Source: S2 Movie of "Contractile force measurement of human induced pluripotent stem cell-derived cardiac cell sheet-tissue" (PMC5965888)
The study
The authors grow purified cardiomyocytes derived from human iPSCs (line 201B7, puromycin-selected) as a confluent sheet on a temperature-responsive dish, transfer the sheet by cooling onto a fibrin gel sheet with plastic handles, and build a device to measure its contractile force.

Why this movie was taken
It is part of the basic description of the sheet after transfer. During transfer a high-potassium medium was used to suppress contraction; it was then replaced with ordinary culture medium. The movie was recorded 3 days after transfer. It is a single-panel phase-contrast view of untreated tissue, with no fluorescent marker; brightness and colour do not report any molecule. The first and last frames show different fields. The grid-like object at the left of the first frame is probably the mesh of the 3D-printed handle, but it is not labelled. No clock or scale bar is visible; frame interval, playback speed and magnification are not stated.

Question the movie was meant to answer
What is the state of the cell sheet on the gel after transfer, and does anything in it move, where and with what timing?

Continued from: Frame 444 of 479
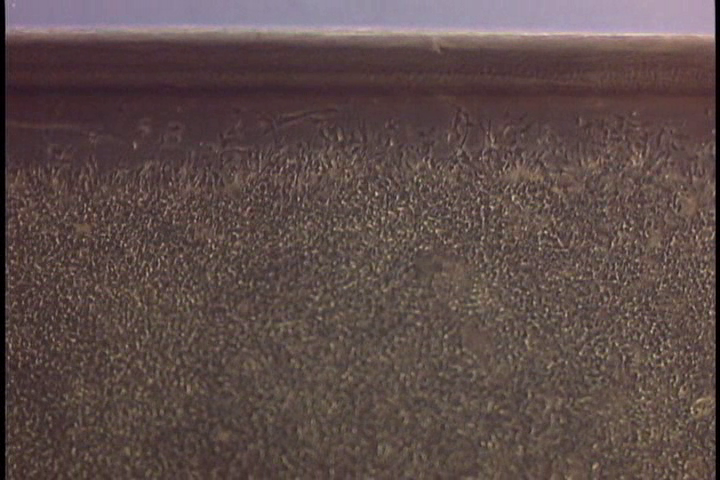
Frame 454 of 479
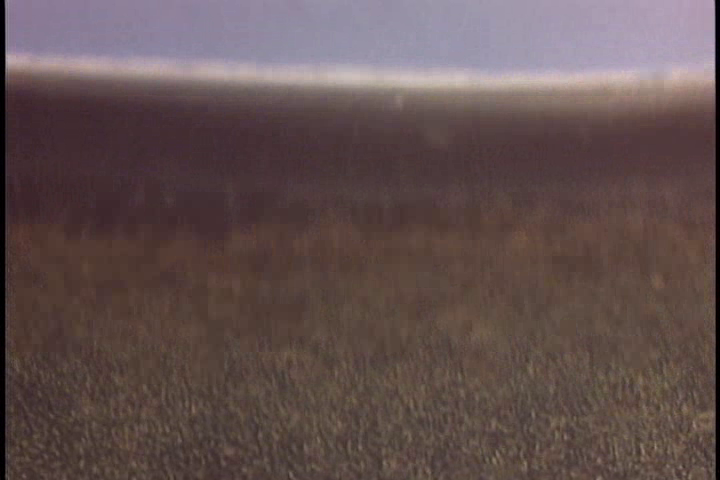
The sheet fires again on schedule, and the cardiomyocytes are in the fast rise of shortening. They stay at rest through frame 449, with the separate elongated cells in place, then smear across the edge at 451 along the whole visible margin. That is about one 34-frame cycle after the last beat, so the rhythm remains steady, probably from the same pacemaker in the coupled sheet.

The order of movement suggests how force reaches the gel. At 451 and 452 the cellular margin has already moved inward while the rim's inner border holds nearly still and its outer edge shifts only slightly. By 454 the whole rim is hauled in and bows, and the cell-free band is much wider. The cells therefore probably stretch and tilt the compliant fibrin before the rim follows in bulk. The rim is still blurred, so peak may not be reached. Deeper cells keep some texture, though streaked, again consistent with motion accumulating toward the free edge.

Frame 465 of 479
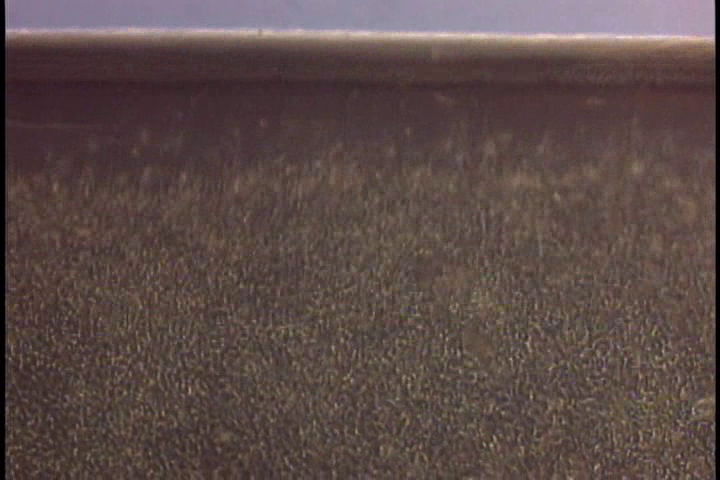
The sheet peaks and gives up most of this beat's tension. The cardiomyocytes hold the gel rim in its deepest bow near frame 456, about five frames after onset, yield slowly to about 458, and release faster until the rim is almost straight at 465. This again fits a slow first phase of crossbridge detachment or cycling while calcium falls, followed by faster relaxation, with gel recoil helping.

The two gel specks draw together steadily, to roughly half their peak spacing by 463, and by 465 the one nearer the rim is hard to identify at its border. Stretch alone would require very large strain in the fibrin within one beat, so rolling of the curved rim probably explains much of the apparent widening of the cell-free band. The cellular margin still travels about one and a half times as far as the rim, so some stretch is likely too.

Cell texture returns toward the margin, but the outer cells remain slightly drawn out across the edge, so settling is unfinished. The 34-frame rhythm puts the next onset near 485, after the movie ends.

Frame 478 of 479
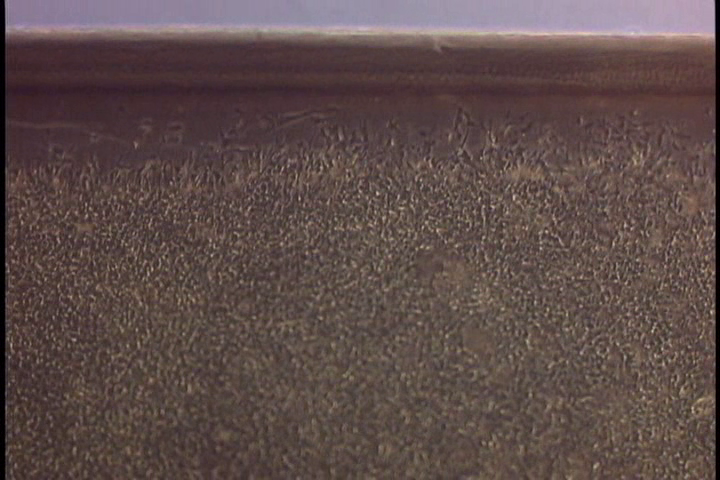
The sheet gives up its last tension and rests, so the movie ends in diastole. The outer cardiomyocytes settle only slightly between 465 and 467, yet the margin recovers about half of its missing sharp texture in that step; the rest returns over the next several frames, after the cells have almost stopped moving. Deeper cells soften meanwhile, again fitting a gel that untilts as crossbridges detach. From about 471 to 478 rim, margin and interior hold still, without an early or secondary twitch, probably with cytosolic calcium low.

The separate elongated cells keep their places relative to the rim and dense layer, so repeated beating has caused no visible detachment or creep here. Overall, three days after transfer the sheet is attached, beats regularly at 33.6 frames per cycle in both regions viewed, and moves the gel rim and handle. Force, rate in real time and conduction speed remain unmeasured here, as does whether firing is spontaneous.

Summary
The system is a human iPSC-derived cardiomyocyte sheet on compliant fibrin that works as a small, rhythmically loaded muscle. The cells shorten nearly together, probably through gap-junction-coupled action potentials and calcium release; their pull draws the gel rim inward and the handle toward the tissue. Calcium reuptake, crossbridge detachment and elastic recoil then probably restore the resting shape.

The movie shows 14 beats, with the rim peaking near frames 19, 53, 87, 120, 153, 187, 221, 255, 288, 322, 355, 388, 422 and 456. Spacing is 33.6 frames, varying by only a fraction of a frame. Each beat rises in about five to six frames, falls over about nine, and is followed by rest for roughly half the cycle. The handle makes the same stroke in all seven beats in which it is seen, about a seventh of its mesh spacing. After the view panned along the free edge (about frames 239–301), the rim's excursion was larger but the rhythm unchanged. Rest positions drift slightly, but handle, cells and rim drift together, so this is movement of the construct or stage rather than creep. The sheet ends at rest at 478, without visible tearing or detachment.

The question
The movie answers the question clearly for tissue state and relative timing, and partly for the rest. Three days after transfer, the sheet is continuous, attached and contracting. The handle moves (rest at frame 1, peaks near 20 and 87), the gel rim bows inward (288, 322, 355, 388, 422, 456), and the cellular margin travels about one and a half times as far as the rim, while the deepest cells in view travel about a quarter as far as the margin. Margin and deep cells start moving in the same frame. Rest recurs at 302–313, 337–343, 436–444 and 471–478. Beats come every 33.6 frames in both regions. The potassium block has evidently reversed. The movie does not give real-time rate, force or conduction speed, or show whether firing is spontaneous or how contraction returned after washout.

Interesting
1. The rhythm keeps its phase across the pan to within about half a frame, and beat-to-beat variation is below about half a percent. The two regions therefore probably share one pacemaker, with at most a small delay. I am fairly sure of the shared rhythm, less of its source: spontaneously beating hiPSC-derived clusters vary by about 3% on average (PMC6773847), so unmentioned pacing is possible, although a companion movie of a sheet still on its dish also beats to within about 1%. Wide-field calcium or voltage imaging, with and without a gap-junction blocker, would test this.

2. The gel appears to curl with each beat: margin cells lose focus while the rim is crisp, and gel specks change apparent spacing. A companion whole-tissue movie fits this, because the bowed rim catches a bright glint only during contraction. Cells pulling on one face of the gel could bend it, so in-plane motion would misstate shortening. I am moderately sure; motion and compression also blur cells. Side-view imaging or beads at several depths would separate bending from stretch.

3. Separate elongated cells beyond the dense layer keep their places relative to the rim through repeated beats (343, 478). They could be spreading cardiomyocytes or residual non-myocytes, and I cannot tell which. Staining for cardiac troponin T and vimentin, with daily imaging, would show their identity and whether they migrate.

